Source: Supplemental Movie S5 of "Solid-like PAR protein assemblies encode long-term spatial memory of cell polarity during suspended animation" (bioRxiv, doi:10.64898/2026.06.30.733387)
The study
The authors reversibly deprive C. elegans one-cell embryos of oxygen, which arrests them, and ask what happens to the PAR cell polarity proteins during arrest and after oxygen returns.

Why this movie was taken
To compare embryos with normal or altered PAR-3. Left, par-3(WT); right, par-3(RitC), whose PAR-3 cannot oligomerize and is tethered to the membrane by a short peptide; earlier work found it supports normal asymmetric division in normal oxygen. Red, PAR-6::mScarlet (an anterior PAR protein); cyan, GFP::PAR-2 (a posterior PAR protein); overlap looks whitish. Normally the zygote divides into a larger AB and a smaller P1 cell, and AB divides first. Spinning disk confocal, apparently midplane. Printed labels give minutes and the phase, "Anoxia" or "Recovery" (oxygen restored). The caption gives time from anoxia entry, but the clock probably restarts at recovery (unsure). The related experiments used 4 h of anoxia; the duration here is not stated. No scale bar is visible in the frames supplied.

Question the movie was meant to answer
How are PAR-6 and PAR-2 distributed during anoxia and after reoxygenation, how do the embryos then divide, and does this depend on the form of PAR-3?

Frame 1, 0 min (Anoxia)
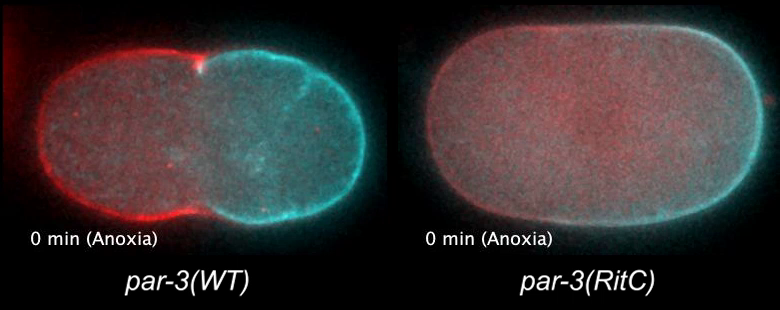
Each embryo is a one-cell C. elegans zygote whose membrane is normally split into two opposing PAR domains. In the anterior, PAR-3 helps load PAR-6 and the kinase aPKC, which phosphorylates PAR-2 and drives it off the membrane; in the posterior, PAR-2 recruits PAR-1, which antagonizes PAR-3. Actomyosin flow helps establish this pattern, and PAR-3 oligomers, by staying on the membrane longer, help the flow carry anterior PARs forward [PMC10238861]. Because phosphorylation and contractility both consume ATP, anoxia tests which parts of the pattern survive when energy falls, and whether PAR-3 oligomerization matters for keeping or rebuilding it.

At anoxia entry the WT zygote is strongly polarized: PAR-6 lines the anterior membrane, PAR-2 lines the posterior, and they meet at a sharp boundary. The cortex has ingressed there, more deeply on one side, where both signals overlap at the furrow tip, probably because membrane is folded together. This could be a pseudocleavage or an early cytokinetic furrow; one frame cannot decide.

The RitC zygote is unfurrowed and visibly polarized mainly in PAR-2, which is concentrated at the posterior pole and fades along the flanks. PAR-6 is mostly cytoplasmic, with only a faint rim that runs around nearly the whole membrane. This fits poorer loading and clearing without oligomers: in other work PAR-3(RitC) itself stayed partly on the posterior membrane [PMC10238861]. The embryos may differ in cell-cycle stage, so genotype need not explain every difference.

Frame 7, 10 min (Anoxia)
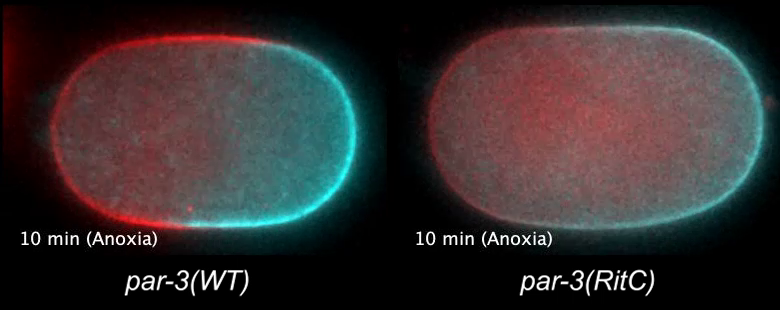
The WT zygote relaxes its cortex without losing its polarity. The furrow is almost gone by 5 min, leaving small PAR-rich remnants at the boundary that have vanished by 10 min, when the outline is smooth. Falling ATP probably disables myosin contractility, but pseudocleavage furrows also regress in normal oxygen, so this does not settle which furrow it was.

PAR-6 and PAR-2 still occupy opposite membranes, so the pattern does not need a standing furrow and outlasts its loss. Their border is now skewed: PAR-6 reaches further posterior along one side, to about 70% of the embryo's length, while PAR-2 reaches slightly further anterior along the other. Relaxing cortex may have carried the domains, or the zygote may have rolled. PAR-2 also looks denser on the posterior membrane, perhaps because aPKC is removing less of it, though a focus shift could contribute.

The RitC zygote keeps its posterior PAR-2 cap, while PAR-6 remains mostly cytoplasmic with a faint rim on nearly all of the membrane. Ten minutes therefore has not erased the existing PAR polarity in either embryo.

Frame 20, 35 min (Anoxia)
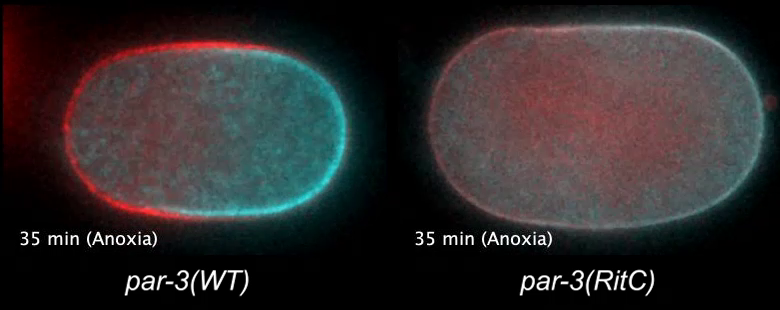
The two zygotes now diverge: WT keeps opposing PAR domains, while RitC gradually loses segregation. In RitC, the posterior PAR-2 cap fades and the anterior membrane begins to gain PAR-2, leaving by 35 min a faint, nearly continuous rim shared with PAR-6, in which PAR-2 is only somewhat higher on the posterior and flanks. Falling ATP probably weakens aPKC phosphorylation and so mutual exclusion, letting PAR-2 redistribute by diffusion and exchange with cytoplasm.

WT still has PAR-6 along the anterior membrane, brighter and slightly uneven at the pole, and PAR-2 along the posterior, though dimmer than at 10 min. In normal oxygen PAR-3 oligomers swap subunits within seconds [PMC11383301], so ordinary oligomers would not be a fixed anchor. In this study's PAR-3 movie, however, the clusters enlarge and become nearly immobile over the first 20 to 40 min of anoxia, so they could hold PAR-6 in place without much energy. The uneven anterior PAR-6 may be the same clustering, although PAR-3 is unlabelled here. A thin PAR-6 edge outside PAR-2 could be channel offset, so it is not clear mixing.

The WT outline also shrinks gradually from about 20 min and its cytoplasm coarsens; water loss or focus drift could explain the shrinkage. Neither zygote divides, consistent with arrest.

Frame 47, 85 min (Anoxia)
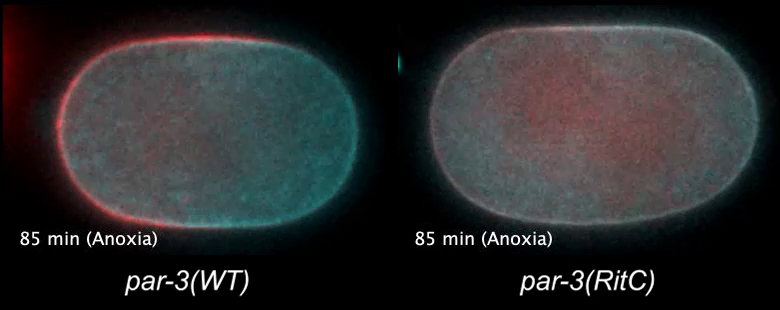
The WT zygote loses PAR-2 polarity while it keeps PAR-6 polarity, so the two halves of the pattern come apart. PAR-2 drops from the posterior membrane and at the same time appears on the anterior membrane, which it reaches clearly by 45 to 55 min; by 70 to 85 min it forms a thin, nearly even rim around the whole embryo. Its cytoplasmic signal also evens out from posterior to anterior. This is a redistribution, since bleaching could not raise anterior PAR-2. A GFP::PAR-2 embryo in another movie of this study also shows PAR-2 spreading to the anterior membrane by about 55 to 85 min.

PAR-6 stays confined to the anterior membrane and flanks, as bright at the pole as before. PAR-2 now overlaps it there, so retained PAR-6 no longer excludes PAR-2. Falling ATP probably silences aPKC; in normal zygotes PAR-3-bound clusters already hold aPKC inactive [PMC5563072], so clustering could preserve PAR-6 position without its exclusion activity.

The WT outline and finer cytoplasm return by 45 min, so the earlier shrinkage and coarsening were probably focus drift. RitC finishes losing its PAR-2 cap: posterior and anterior membrane levels become nearly equal, leaving a faint mixed rim, somewhat stronger along one flank. Neither zygote divides.

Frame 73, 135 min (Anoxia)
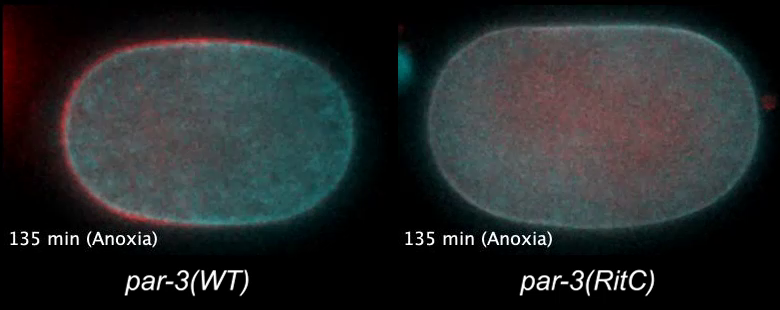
The WT zygote still holds its anterior PAR-6 domain more than two hours into anoxia, although PAR-2 is no longer polarized. PAR-6 remains confined to the anterior membrane and flanks, becoming dimmer and thinner without spreading to the posterior pole. Its membrane signal falls by about a fifth while the surrounding cytoplasm hardly dims, which suggests slow dissociation more than bleaching. This fits PAR-3 clusters holding PAR-6 in place with little energy.

PAR-2 remains a faint rim around the whole embryo, including the anterior membrane where PAR-6 sits, and its cytoplasmic haze is even from end to end. The pale edge along anterior PAR-6 is therefore PAR-2 sharing that membrane, as expected if aPKC exclusion has stopped. Coexistence for an hour or more means neither protein is displacing the other, so mutual exclusion appears suspended in both directions.

RitC keeps its faint, mixed rim, while its cytoplasmic PAR-6 dims slightly. No domains re-form, and both zygotes remain arrested and undivided.

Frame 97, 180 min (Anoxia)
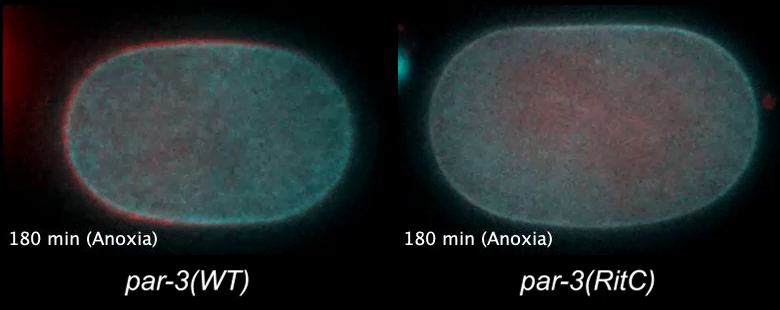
Both zygotes are close to a standstill: after three hours without oxygen, WT still has an anterior PAR-6 domain and RitC still lacks clear domains. In WT, PAR-6 dims further but keeps roughly the same reach along the anterior membrane and flanks. If PAR-6 were spreading freely, its boundary should have blurred toward the posterior, so slow loss in place fits better, with PAR-3 clusters probably acting as the anchor.

PAR-2 stays a faint, nearly uniform rim on anterior and posterior membrane alike, with an even cytoplasmic haze. WT has thus been without PAR-2 polarity for well over an hour, and the only positional information still visible is PAR-6.

RitC keeps its faint rim, strongest along one flank, with little PAR-6 contrast and dimmer central cytoplasmic PAR-6. Neither zygote furrows or divides, so the arrest is stable.

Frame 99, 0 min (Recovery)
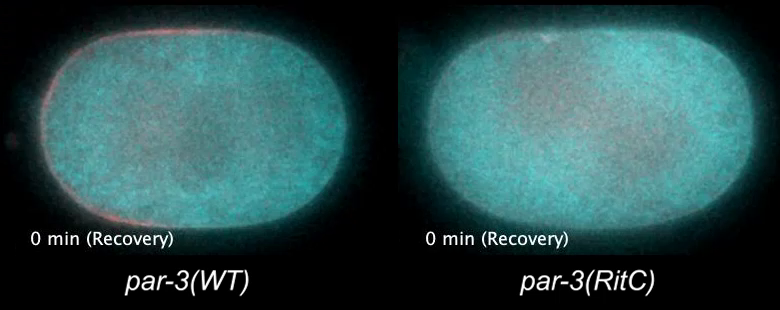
Oxygen returns to two zygotes with different starting patterns: WT still carries an anterior PAR-6 domain, while RitC has none. In WT, PAR-6 remains on the anterior membrane and flanks with about the same reach as at 180 min, so this asymmetry could serve as a template for rebuilding. PAR-2 gives no such information: the faint rim it formed around the whole embryo no longer stands out from the cytoplasm, either because PAR-2 has left the membrane or because the brighter cytoplasm hides it.

PAR-2 signal has jumped throughout both cytoplasms. A jump shared by both embryos is more likely new imaging or display settings than new protein or release from the membrane, although pH recovery or oxygen-dependent GFP maturation could contribute. Brightness therefore cannot be compared across this transition.

RitC's rim stays faint and unsegregated. Two central areas hold relatively less PAR-2 and more PAR-6, perhaps marking nuclear or spindle regions. A small mixed spot on one flank lies where a slight dent came and went during anoxia, so it is more likely a membrane fold than a first contraction. Neither zygote has formed a furrow, so visible repolarization and division have yet to begin.

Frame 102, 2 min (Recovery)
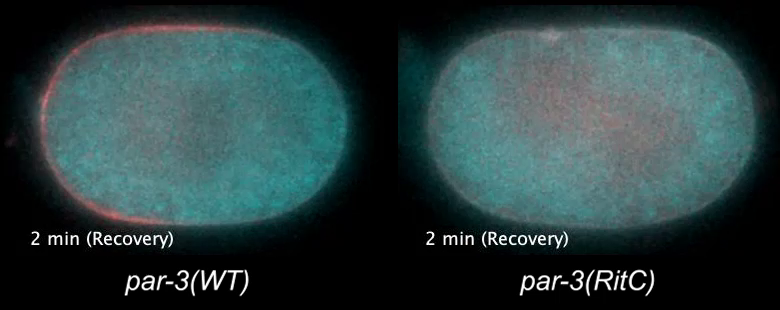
The WT zygote enters reoxygenation by strengthening PAR-6 within its surviving anterior domain rather than building a new one. PAR-6 forms a stronger, more continuous line along the anterior pole and flanks, with nearly unchanged limits. The gain is modest, roughly a tenth at the pole and less along the flanks, but it occurs while cytoplasmic PAR-6 falls slightly in both zygotes, so a general brightening does not explain it. ATP recovery could let PAR-6 reload onto sites still marked by PAR-3 oligomers. PAR-2 haze dims in both zygotes, probably an imaging change, and PAR-2 has no membrane domain and no posterior bias in the cytoplasm.

In RitC, the rim stands out somewhat better against the dimmer cytoplasm but remains mixed all the way round. PAR-6 looks more evident in an oblique central band joining the two PAR-2-poor areas, mainly because PAR-2 has dimmed around it; the band may surround the spindle or nuclei. The small flank spot persists without deepening, which favors a stationary fold over an advancing furrow. Neither zygote has begun dividing.

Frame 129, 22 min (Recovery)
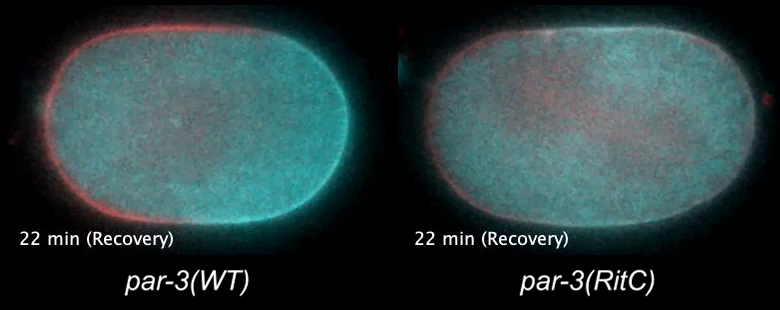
The WT zygote now rebuilds its posterior domain opposite the surviving anterior one. PAR-6 becomes clearer over the first 6 min and then holds roughly the same territory. PAR-2 stays cytoplasmic, with no posterior bias, until 18 min. A faint posterior rim appears at 20 min, and by 22 min PAR-2 lines the posterior pole and flanks, stopping near the PAR-6 edges. The long lag and rapid loading suggest a threshold, perhaps set by returning kinase activity, cell-cycle restart or PAR-2's self-reinforcing membrane binding. In other work the posterior proteins PAR-1 and CHIN-1 load onto membrane as CDK-1 rises at mitotic entry [PMC13170641], so restart is a good candidate. Loading only where PAR-6 is scarce supports the template idea: retained PAR-6, with reactivated aPKC, probably tells PAR-2 where not to bind. No contraction accompanies this, so large-scale flow seems unnecessary, although cortical flow is not measured here.

RitC begins segregating PAR-2 at about the same time, but weakly and off-axis. By 22 min PAR-2 is strongest along one flank, weaker on the opposite flank and no higher at the posterior pole, while PAR-6 becomes clearer on the anterior membrane. Without an anterior template, a local cue or chance may choose the PAR-2 sites. The old flank spot largely fades without becoming a furrow, and neither zygote has divided.

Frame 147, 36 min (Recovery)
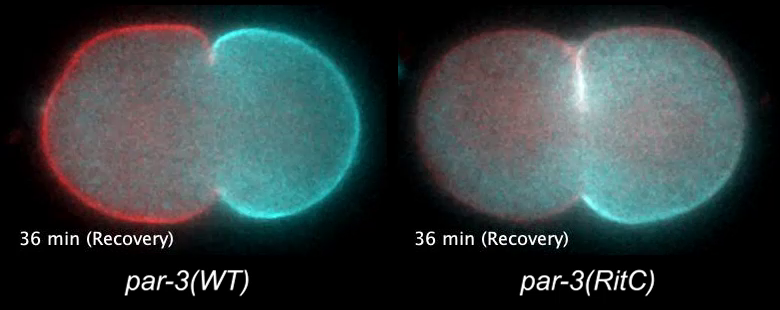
Both zygotes sharpen their polarity and then begin cytokinesis between 32 and 36 min, RitC slightly first, but only WT aligns division with clean opposing domains. In WT, posterior PAR-2 strengthens while PAR-2 clears from the anterior, so exclusion is working again. Between 28 and 30 min PAR-6 withdraws from both flanks and brightens at the anterior pole as PAR-2 advances. Flow or renewed PAR-2/PAR-1 antagonism could push PAR-6 back, so flow may refine the pattern even if it did not start it. By 36 min the boundaries meet the furrow, slightly posterior of centre, placing PAR-6 in the larger future AB and PAR-2 in future P1.

RitC recovers contractility and division without normal axial polarity. Its cortex first buckles: a PAR-2-rich patch projects inward from one flank at 26 min, and a PAR-6-rich fold forms at the border of the two signals on the other at 30 min; both are gone by 32 min. PAR-2 lines both flanks, while PAR-6 marks the anterior and, more weakly, the posterior pole. The furrow appears by 34 min and cuts near the middle, deeper on one side, where PAR-2 and PAR-6 overlap on folded membrane. PAR-2 strengthens beside the shallower ingression, and cytoplasmic PAR-6 separates into both halves. Poor polarity probably leaves the spindle nearly centred, though the spindle is unlabelled.

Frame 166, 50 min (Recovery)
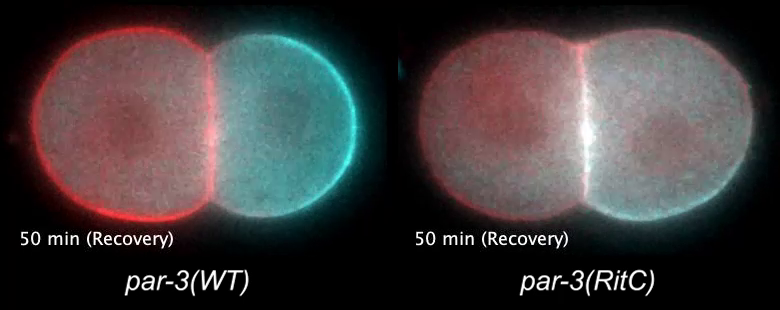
Both zygotes finish cytokinesis by 38 min, but only WT yields daughters with clearly different size and PAR identity. PAR-6 lines the larger AB, while the smaller P1, about 44% of the section, inherits PAR-2, so recovery restores a normal-looking first division.

P1 then starts polarizing anew. Its outer PAR-2 is weakest at 38 min, as cytokinesis ends, while the AB–P1 contact carries mixed signal; from 44 to 50 min PAR-2 leaves the contact and concentrates on the posterior membrane, which nearly doubles from its low. PAR-6 comes to dominate the contact, although AB's and P1's membranes cannot be resolved there. In normal P1, anterior PARs carried into the furrow start this asymmetry [PMC13170641]; renewed aPKC exclusion could then clear PAR-2.

RitC's daughters are nearly equal, split at mid-length. Their contact stays rich in both proteins, and the posterior daughter keeps PAR-2 on one flank without building a polar domain, so segregation remains poor. Rounded central areas in both embryos' daughters by 48–50 min are probably re-formed nuclei, suggesting the cell cycle continues despite RitC's faulty polarity. PAR-6 also brightens by about a quarter in both embryos from 36 to 50 min, perhaps from new synthesis or maturing mScarlet. No second division has begun.

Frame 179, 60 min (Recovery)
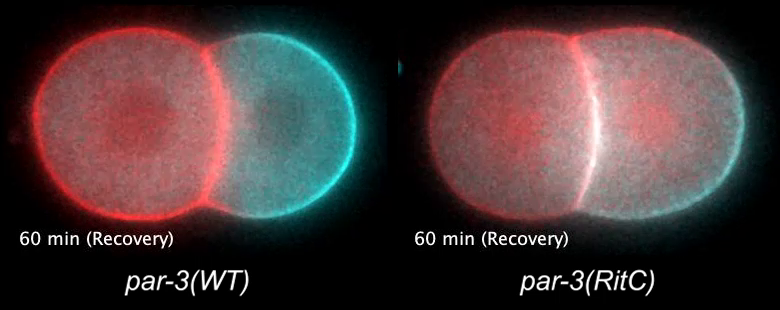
The daughters appear to be heading into mitosis, but none has furrowed. In WT, AB's central area becomes richer in PAR-6 and less sharply bounded by 60 min, while P1 keeps a distinct, signal-poor nucleus. AB may therefore be nearing nuclear envelope breakdown first, as in normal development. In RitC, a PAR-6-rich centre appears in the anterior daughter at 58 min and in the posterior by 60 min, perhaps as spindle regions form. The cells are nearly in step, though focus could affect this timing.

The anterior daughter bulges into its sister in both embryos, from 52 min in RitC and clearly by 56 min in WT. Rising cortical tension during mitotic rounding could raise its pressure.

P1 holds its posterior PAR-2 domain opposite the PAR-6-rich contact. RitC's posterior daughter now segregates partially: PAR-2 lines its posterior and one flank, while PAR-6 marks the other flank. The contact loses some PAR-2 but stays mixed, so exclusion remains incomplete.

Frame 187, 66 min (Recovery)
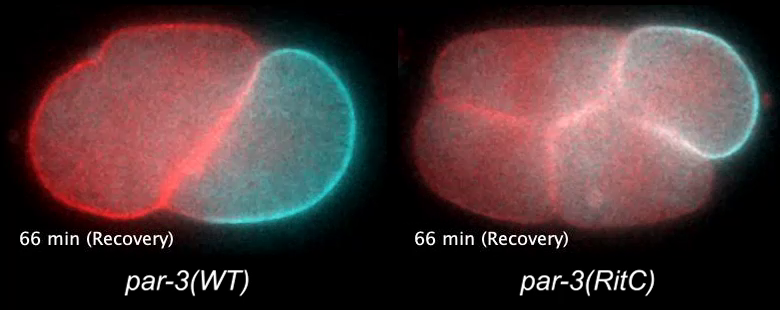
AB enters cytokinesis before P1 in WT, restoring the normal division order. AB's PAR-6-rich centre disperses by 64 min, probably as the spindle enters anaphase. By 66 min AB has elongated obliquely, tilting its contact with P1, and begun furrowing from its outer surface. P1 stays undivided, with PAR-2 opposite the PAR-6-rich contact, although its nucleus is no longer distinct and it may now be entering mitosis.

Both RitC daughters divide almost together, consistent with having inherited similar cell-cycle regulators. The anterior daughter widens across the embryo by 62 min and furrows from its anterior side by 64 min; its sister starts indenting by 64 min and is deeply cleaved by 66 min. PAR-2 shifts from one flank to the other by 62 min, probably because the posterior daughter rotates under its neighbour's push. The furrow then cuts near the PAR-2 edge, leaving most PAR-2 in one product. Polarity is therefore partly regained, but off-axis, without restoring the normal difference in division timing.

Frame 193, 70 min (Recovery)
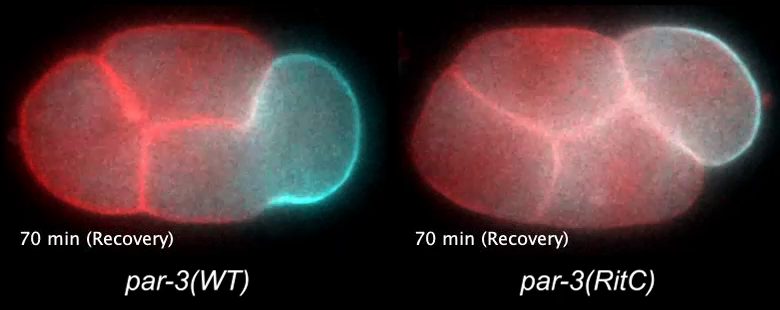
WT restores the normal second round: AB completes its one-sided furrow and P1 then divides asymmetrically. AB's PAR-6-rich furrow, about a third of the way in at 68 min, reaches the AB–P1 contact by 70 min, separating ABa from ABp. P1 is unfurrowed at 68 min, though its PAR-2 has drawn back along the outer flank and PAR-6 extends past the contact. By 70 min P1 indents at the PAR-2 edge, leaving PAR-2 to future P2 and PAR-6 on future EMS membrane. No membrane is resolved between them, so abscission is probably incomplete. PAR-2-rich cytoplasm also lies on the P2 side. Alignment of furrow and boundary suggests that polarity rebuilt after anoxia guides P1's spindle.

RitC completes both divisions by 68 min, giving four cells. Only one inherits a clear PAR-2 domain, on its outer membrane. Its contacts become relatively PAR-6-richer by 70 min, perhaps as aPKC begins clearing PAR-2 there, so partial segregation persists without restoring normal lineage timing.

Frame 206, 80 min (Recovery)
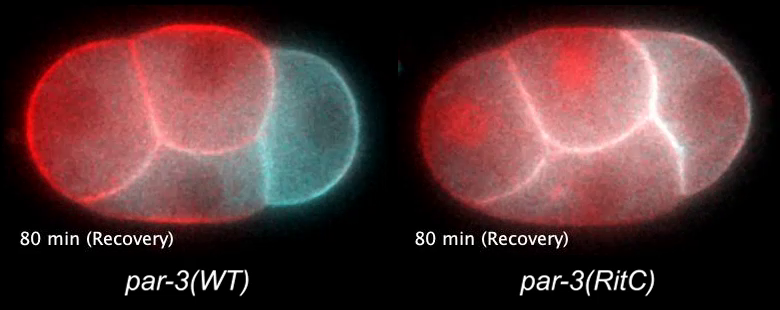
WT P1 completes its asymmetric division, and its daughter P2 then begins to move PAR-2 toward EMS. By 72 to 74 min P2 is closed off with PAR-2 around nearly its whole membrane. From 78 to 80 min the outer membrane dims while the EMS contact keeps PAR-2, and PAR-6 marks more of the ABp contact. This resembles the polarity reversal known in normal P2, in which a MES-1/SRC-1 cue at the EMS contact draws PAR-2 there [PMC13170641].

RitC's PAR-2-inheriting cell makes a similar, less cleanly sorted shift: PAR-2 leaves its outer membrane between 76 and 80 min as its contacts brighten with mixed signal. It may have some P2-like character. However, contacts among the other three RitC cells gain PAR-2 over the same minutes, so general sorting of PAR-2 to cell contacts explains the change equally well. Either reading weakens my suggestion that aPKC was clearing PAR-2 from these contacts.

WT AB daughters keep PAR-6 on outer surfaces while their contacts also gain some PAR-2, probably the onset of radial polarity. By 80 min RitC's two anterior cells have PAR-6-rich centres, suggesting mitotic entry ahead of the posterior cells, so some timing asymmetry may have emerged.

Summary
PAR-6 (with aPKC) and PAR-2 hold opposite membranes by mutual exclusion, which needs ATP for phosphorylation. WT entered anoxia strongly polarized; RitC had a posterior PAR-2 cap but only a faint PAR-6 rim all round. WT lost its furrow within 10 min but kept anterior PAR-6 through 180 min, while PAR-2 left the posterior and by 70–85 min formed a faint, even rim around the whole embryo, overlapping PAR-6. RitC lost its PAR-2 cap between 20 and 85 min. PAR-3 clusters, which become nearly immobile in this study's PAR-3 movie, probably anchored PAR-6 at little energy cost.

After oxygen returned, PAR-6 strengthened first within its old domain. WT PAR-2 stayed cytoplasmic until 18 min, then lined the posterior membrane by 22 min. RitC segregated PAR-2 weakly and off-axis, along its flanks. RitC furrowed by 34 min and WT by 36 min; both finished cytokinesis by 38 min. WT produced a larger AB and a smaller P1 that re-polarized; AB furrowed by 66 min, P1 by 70 min. RitC produced nearly equal daughters that divided almost together, giving four cells by 68 min, one inheriting most PAR-2.

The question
The movie answers clearly for these two embryos, but only partly in general: one embryo per genotype. Anoxia separates the two proteins in WT: PAR-6 stays anterior, PAR-2 becomes uniform. RitC keeps neither pattern. On recovery, WT rebuilds opposing domains (22 min) and divides asymmetrically in size, identity and timing (36–70 min). RitC recovers division, but polarity is partial and misplaced, and its daughters are nearly equal and synchronous (34–68 min). Because PAR-3(RitC) supports unequal division in normal oxygen [PMC10238861], the defect probably reflects loss of stored pattern during anoxia. Dependence on PAR-3's form is therefore strongly suggested. Oligomerization itself is not isolated, because RitC also tethers PAR-3 differently and began less polarized. Stage differences are a lesser worry, since both furrowed within about 2 min of each other. The brightness jump at recovery prevents comparison across it; bleaching cannot explain PAR-2 rising on the anterior membrane.

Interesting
First, WT PAR-6 and PAR-2 share the anterior membrane for more than an hour, so retained PAR-6 marks position without excluding PAR-2. aPKC held inactive in PAR-3 clusters [PMC5563072] or starved of ATP could explain this. The overlap is clear, the cause uncertain. An aPKC activity reporter and PAR-3 imaging through reoxygenation would test it.

Second, WT PAR-2 reloads late and abruptly (20–22 min) without visible contraction. It may await a kinase or cell-cycle threshold, since the posterior proteins PAR-1 and CHIN-1 load as CDK-1 rises at mitotic entry [PMC13170641], with retained PAR-6 acting as a template. Imaging ATP and chromosomes, and inhibiting CDK-1, aPKC or myosin at reoxygenation, would test this.

Third, WT's furrow relaxes within 10 min while PAR-6 polarity lasts hours, so maintaining PAR-6 may need far less energy than contractility. I am moderately confident: WT later made one clean furrow, so the first was probably pseudocleavage, which regresses anyway. Stage-matched embryos with labelled myosin, with and without oxygen, would separate these explanations.

